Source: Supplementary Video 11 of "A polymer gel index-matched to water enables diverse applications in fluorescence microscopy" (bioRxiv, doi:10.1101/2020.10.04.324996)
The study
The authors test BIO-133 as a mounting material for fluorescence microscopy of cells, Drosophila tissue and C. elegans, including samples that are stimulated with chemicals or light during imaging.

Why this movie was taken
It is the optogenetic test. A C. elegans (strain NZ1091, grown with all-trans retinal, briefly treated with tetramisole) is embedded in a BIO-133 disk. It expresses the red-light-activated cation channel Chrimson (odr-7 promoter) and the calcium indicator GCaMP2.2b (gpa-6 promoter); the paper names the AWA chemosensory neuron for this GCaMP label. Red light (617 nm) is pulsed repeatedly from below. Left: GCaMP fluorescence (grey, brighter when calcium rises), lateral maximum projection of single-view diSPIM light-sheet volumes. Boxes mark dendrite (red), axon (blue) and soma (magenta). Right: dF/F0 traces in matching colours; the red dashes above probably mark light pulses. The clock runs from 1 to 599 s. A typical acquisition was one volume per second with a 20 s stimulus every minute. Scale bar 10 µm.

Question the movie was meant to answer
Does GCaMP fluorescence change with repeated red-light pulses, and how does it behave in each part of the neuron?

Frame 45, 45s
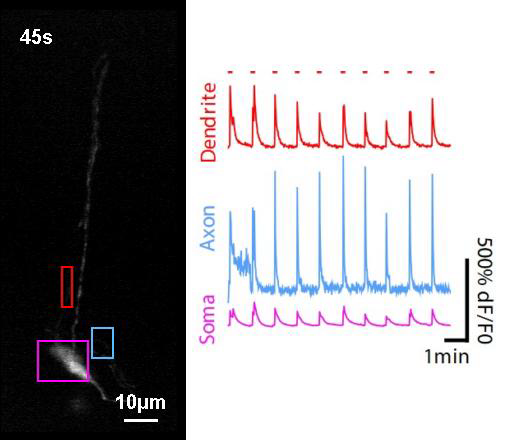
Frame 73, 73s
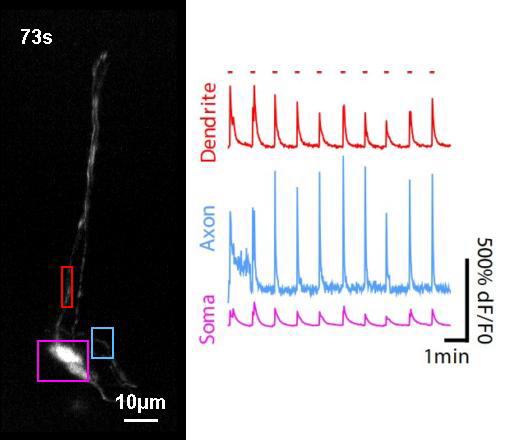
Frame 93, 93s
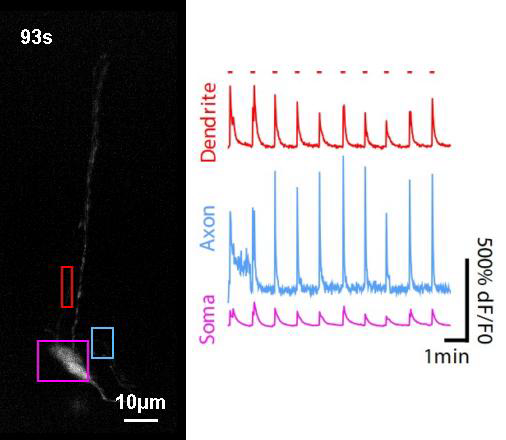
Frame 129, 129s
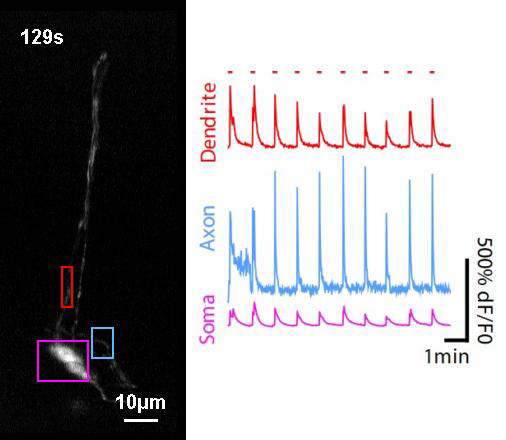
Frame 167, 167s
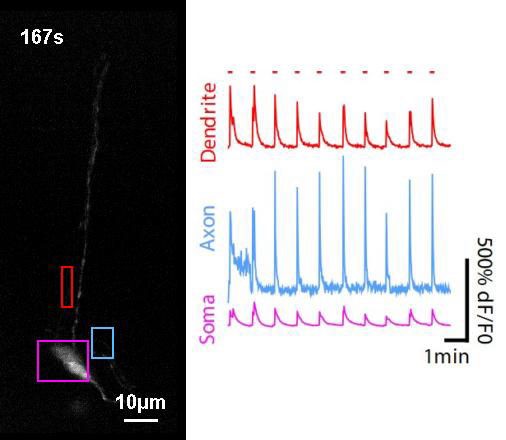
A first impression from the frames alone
A second cell fires late and intermittently, always after the boxed cell. Seen: the rear soma steps up abruptly at about 14, 313 and 493 s (also clear as late steps in the kymograph), roughly 8, 2 and 3 s after the boxed cell's onset, and stays flat at the other seven pulses. Known: AWA can fire all-or-none calcium spikes. Inference: weak Chrimson drive near threshold would give long, variable delays and failures. Alternatively the cell may have little Chrimson and be recruited indirectly through the circuit. A pulse-by-pulse switch within one animal is not explained by the background, which describes one labelled neuron.

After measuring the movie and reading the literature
Twin neurons answer the same light differently
In one worm, two neighbouring neurons that look like the left and right AWA smell neurons went through the same ten light pulses: one responded to 10 of 10, while the other gave a large calcium spike on only 3 of 10, 2-8 seconds later, and no detectable response of its own on the other seven.

Limits first: this is one animal, two cells and three B events, in a compressed projection at one frame per second. No LED record or Chrimson image is available, and no other movie can test repetition.

What is seen is solid. The movie contains two complete neurons. The pixels that brighten when the front cell (A) turns on and those that brighten at the late events trace different cells, each with soma, dendrite and looping axon (map correlation -0.03). A responded to 10 of 10 pulses, twice on the second. The rear cell (B) responded to 3 of 10, at 14, 313 and 493 s, which is 8, 2 and 3 s after A. No other frame exceeds 5% of a B event. All parts of B rise in the same frame, with no sample jump or repeated frame.

Two measurements qualify 'all-or-none'. Small rises occur near B on failed pulses, but the pixels beside the stub and beaded dendrite rise more than those on them, so most of this is A's light; a rise of about 2% of a spike in the trailing process stays unassigned. B's neurite steps also shrink by 28-35% across the three events, while its soma step stays similar.

The cause is untested. A near-threshold AWA sister firing independently fits best. Recruitment by A is less likely, since A fired without B on 7 of 10 pulses. Varying light is not excluded, although A's mean step was equal when B fired and failed (0.977 and 0.980). 'Long, variable delays' is unsafe: the printed light dashes are centred on A's own peaks, so they are not an independent light record. On the 60 s schedule suggested by Methods, A jitters from 6 to 11 s and B fires at 13-14 s.

The source paper draws one soma box around both cells. Its Fig. 4i therefore merges them, and unexplained second bumps match B's spikes. The text read does not mention a second cell. Supp. Fig. 13 shows odour responses only.

Most of the biology has precedent. AWAL and AWAR pulse asynchronously in odour gradients (PMC6054637), and the same constructs gave unequal AWAL and AWAR responses to light (PMC6123791; its traces were not viewable). What remains is one AWA-like cell failing on 7 of 10 light pulses beside a reliable sister. PMC6894930 instead reports AWA answering all or none of four Chrimson pulses, under different conditions.

Decisive tests: original volumes with logged LED timing, mCherry level per cell, and a red-intensity series scored per cell, in wild type and innexin mutants.

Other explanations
(1) B is recruited by A, through the AWAL-AWAR electrical coupling stated in PMC6054637 or via the circuit. For: B follows A 3 of 3 times. Against: A fired without B in 7 of 10 pulses, including a double spike, and delays of 2-8 s are slow for direct coupling. Weak or gated coupling not excluded. About 0.15.
(2) Light pulses differed in strength or timing. For: A's intervals vary 57-64 s; no LED record. Against: A's mean step is the same when B fires and fails (0.977 v 0.980). A's phase is later on two of three B successes (6, 11, 10 v 7,7,7,7,10,7,11), too few to judge. About 0.12.
(3) Spontaneous B spikes near pulses by chance: about 0.05; three events only.
(4) B is an off-target gpa-6 cell, perhaps without Chrimson; mCherry not shown. About 0.06.
(5) One cell, projection, focus or motion artefact: under 0.02.

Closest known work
Nearest: PMC6054637 (opened), Itskovits 2018: AWAL and AWAR, though electrically coupled, pulse asynchronously, or only one pulses (mean correlation 0.32). Same: independent spike-like events in the pair. Differs: smooth odour gradients, not light.
PMC6123791 (opened), Burnett 2018: same GCaMP and Chrimson constructs, diSPIM, 10 s red pulses each minute; both AWAs reliable at first, AWAL declining more. Same: unequal sisters under light. Differs: text gives declining size, not pulse-by-pulse failure; its Fig. 4 traces could not be viewed and might show it.
PMC6894930 (opened), Dobosiewicz 2019: AWA answered all or none of four Chrimson pulses, so variability lay between animals. Differs: here one cell switches between pulses; paralysis, illumination and pulse number differ.
PMC7939084 (opened): no AWA optogenetics in the passages found. All-or-none AWA spikes (Liu 2018) seen only as cited in search results PMC7704255 and PMC9120479, not opened.
Left as new: one AWA-like cell failing on 7 of 10 light pulses while its sister answers all 10.

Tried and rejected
LED bleed-through in neuron-free background folded at 60 s: no clear light marker; no positive control, so the null is weak. Red dashes as a light clock: rejected, centred on A's peaks. B-specific sub-threshold calcium on failed pulses: small rises found (trail about 2.4 null SD, stub about 6), but pixels beside the stub rise more, so A's light explains most; no clear B-specific response. B events outside pulses: none above 5% of a full event. A size as predictor of B: none (0.977 v 0.980). Drift, repeated frames, saturation as cause: rejected. Video 10 as a repeat: cannot test.

